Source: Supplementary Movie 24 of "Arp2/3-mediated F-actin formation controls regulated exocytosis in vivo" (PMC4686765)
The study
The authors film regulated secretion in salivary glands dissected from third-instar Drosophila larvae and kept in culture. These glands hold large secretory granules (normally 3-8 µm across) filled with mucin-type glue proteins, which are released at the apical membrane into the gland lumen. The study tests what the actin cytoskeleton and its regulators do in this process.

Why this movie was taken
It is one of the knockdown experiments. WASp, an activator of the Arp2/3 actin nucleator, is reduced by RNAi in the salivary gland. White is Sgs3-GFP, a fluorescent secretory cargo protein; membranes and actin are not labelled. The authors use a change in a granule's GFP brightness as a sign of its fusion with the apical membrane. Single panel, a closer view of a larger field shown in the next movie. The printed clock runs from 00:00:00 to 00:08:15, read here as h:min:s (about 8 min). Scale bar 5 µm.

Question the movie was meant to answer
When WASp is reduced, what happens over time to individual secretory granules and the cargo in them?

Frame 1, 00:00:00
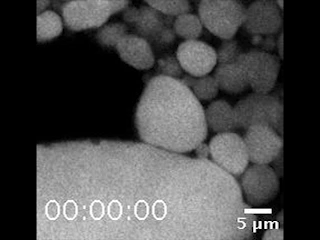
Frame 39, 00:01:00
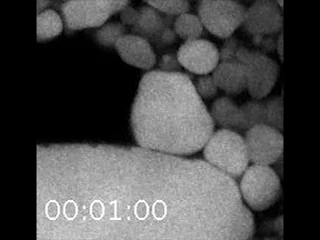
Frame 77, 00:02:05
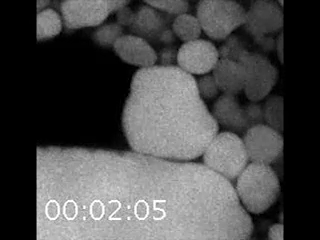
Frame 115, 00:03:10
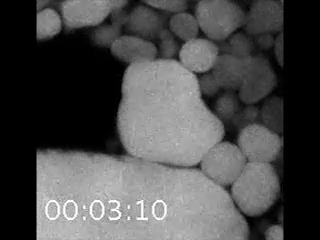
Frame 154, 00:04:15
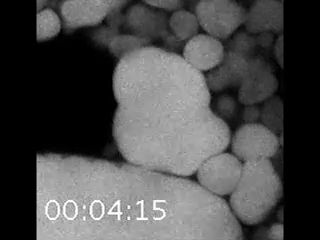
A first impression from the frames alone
The oversized granule behaves like an aneurysm of the lumen, inflating while the lumen withdraws. Seen: the granule lengthens from about 14 to 35 µm at close to lumenal Sgs3-GFP brightness. Beside the nucleus the lumen edge retreats by roughly 10 µm, slowly at first and mostly after 05:20. Known: actomyosin normally stabilises and squeezes fused granules. Inference: undiluted glue flows back from the lumen through a lasting opening, reversing secretion. For equal membrane tension the much larger lumen should have the lower Laplace pressure, so backflow would need either a much softer granule membrane or an actively pressurised lumen. A still contractile apical cortex could be inflating an unsupported fused membrane. Merging of granules outside the plane, or a change in lumen shape, could contribute.

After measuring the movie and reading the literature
Failed glue granule may refill from lumen
In one fly salivary gland with the actin regulator WASp reduced, a fused glue granule swells about tenfold in estimated volume without its cargo dimming while the gland's central cavity shrinks, so secreted glue may be flowing back into the cell, but no opening or tracer was seen.

The tests that would decide this, a tracer in the lumen and 3D imaging, cannot be run on these files, and the search for an opening in the imaged plane was negative. Backflow is therefore a reading, not a result.

A fused glue granule normally swells a little, gains an actomyosin coat and is squeezed empty. With WASp reduced, one granule in one gland does the opposite. Its section grows smoothly from 145 to 711 µm² in 8 min and its long axis from 15 to 35 µm, while its GFP stays flat at 149 to 159 grey levels. Assuming rotational symmetry, volume and cargo both rise about tenfold. The lumen edge beside the nucleus withdraws about 9 µm, some 7 µm after 05:20. The first reader's observation is confirmed.

Water would have diluted the GFP. Merging would need about a hundred ordinary granules, unless large ones lie out of plane. At constant gland outline, the lumen loses roughly a tenth of its section. For the first five minutes its cloudy texture moves toward the cells at 1-1.8 µm/min while the edge moves the other way. This convergence fits glue leaving the lumen into cells, or out of the plane.

Several results speak against it. The granule grows before the nearby edge moves. Near the granule the texture flow stops, then follows the edge, just when withdrawal is fastest. Other balloons in this gland become dimmer than the lumen. In Arp2 and Arp3 RNAi, balloons end brighter than the lumen, which is hard to square with free exchange. The late similar fading of granule and lumen could be bleaching.

Balloons appear in 3 of 3 other perturbed glands (Arp2, Arp3, latrunculin), but clear lumen shrinkage in only 1 of those 3 (Arp2). Latrunculin balloons form over tens of minutes beside an almost stationary edge, which could fit a cortical pump but is another treatment without matched controls. I put backflow as the main source at about 45% for this granule, and the cortical pump at 20%.

The source paper shows this granule (Fig. 5c), reports enlargement and plots it to 90 s (Supplementary Fig. 6). In the passages read it gives no source for the volume and no lumen withdrawal. Supplementary Fig. 8 was read only as a legend. Hydrostatic pressure opposing vesicle integration is established, and modest swelling after fusion is known in this gland. What is left as new is the undimmed tenfold growth beside a shrinking lumen, in one gland.

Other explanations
1. Merging of granules, including large ones above or below the plane (about 27% as main source). For: neighbours disappear at its edge, outline lobed, later two-toned body, balloon and lumen brightness differ elsewhere. Against: smooth growth, no fall toward the dimmer neighbours, authors report no compound fusion in WASp RNAi.
2. A pre-existing pocket or side fold of the lumen moving through the plane (about 13%). For: lumenal brightness, single plane. Against: stable outline, several cells do it.
3. Water uptake or gel hydration as main source (about 10%; more likely for the dimmer balloons). For: early post-fusion swelling is normal (control about 1.4x in area; 47% in volume in one example vesicle of PMC10501449). Against here: about 10x without dimming.
4. For the lumen part only: pure change of shape or flow along or out of the plane (about 45%). For: tip withdrawal with slight widening below, late texture moving with the edge, Arp3 case. Against: net section loss and early opposite flow.
5. Display, drift or focus artefact (about 5%). Against: unfused cells barely move, outline constant.

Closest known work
Nearest: PMC4686765 (opened, source). Same granule, same enlargement, plotted to 90 s. Left as new: no dimming over about 10x estimated volume, lumen loss, early texture flow, and the unproven backflow reading.
PMC10501449 (opened, keyword passages): same gland; fused vesicles swell modestly, pores exceed 1 µm, Arp2/3 needed for pore expansion and stabilisation, which speaks against a lasting wide opening here. No return of cargo in the passages found.
PMC7348895 (opened, review, keyword passages): vesicle membrane is integrated 'against a high hydrostatic pressure' in acinar cells; the general mechanism, without reverse cargo flow.
PMC10038153 (opened by keyword, no match).
From memory only, not opened: 2011 rodent salivary work on granule expansion when actomyosin is blocked.

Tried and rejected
Distance-split watershed of the granule failed, replaced by a polar contour. Integer-pixel texture tracking too coarse, replaced by subpixel tracking with synthetic control. Automatic latrunculin balloon segmentation failed: no latrunculin areas quoted. Full-view WASp granule areas cut off part of the granule and are not used; the Arp2 and Arp3 areas in that call were not checked by overlay and are not quoted. Lumen mask before 520 s includes the granule. Times printed in a check are half the true values and are not used. Latrunculin texture flow has no consistent direction. Arp2 and Arp3 flow seen only as kymographs, not measured. In-plane neck: negative. Laplace argument not testable. No untreated gland at the same magnification was opened.

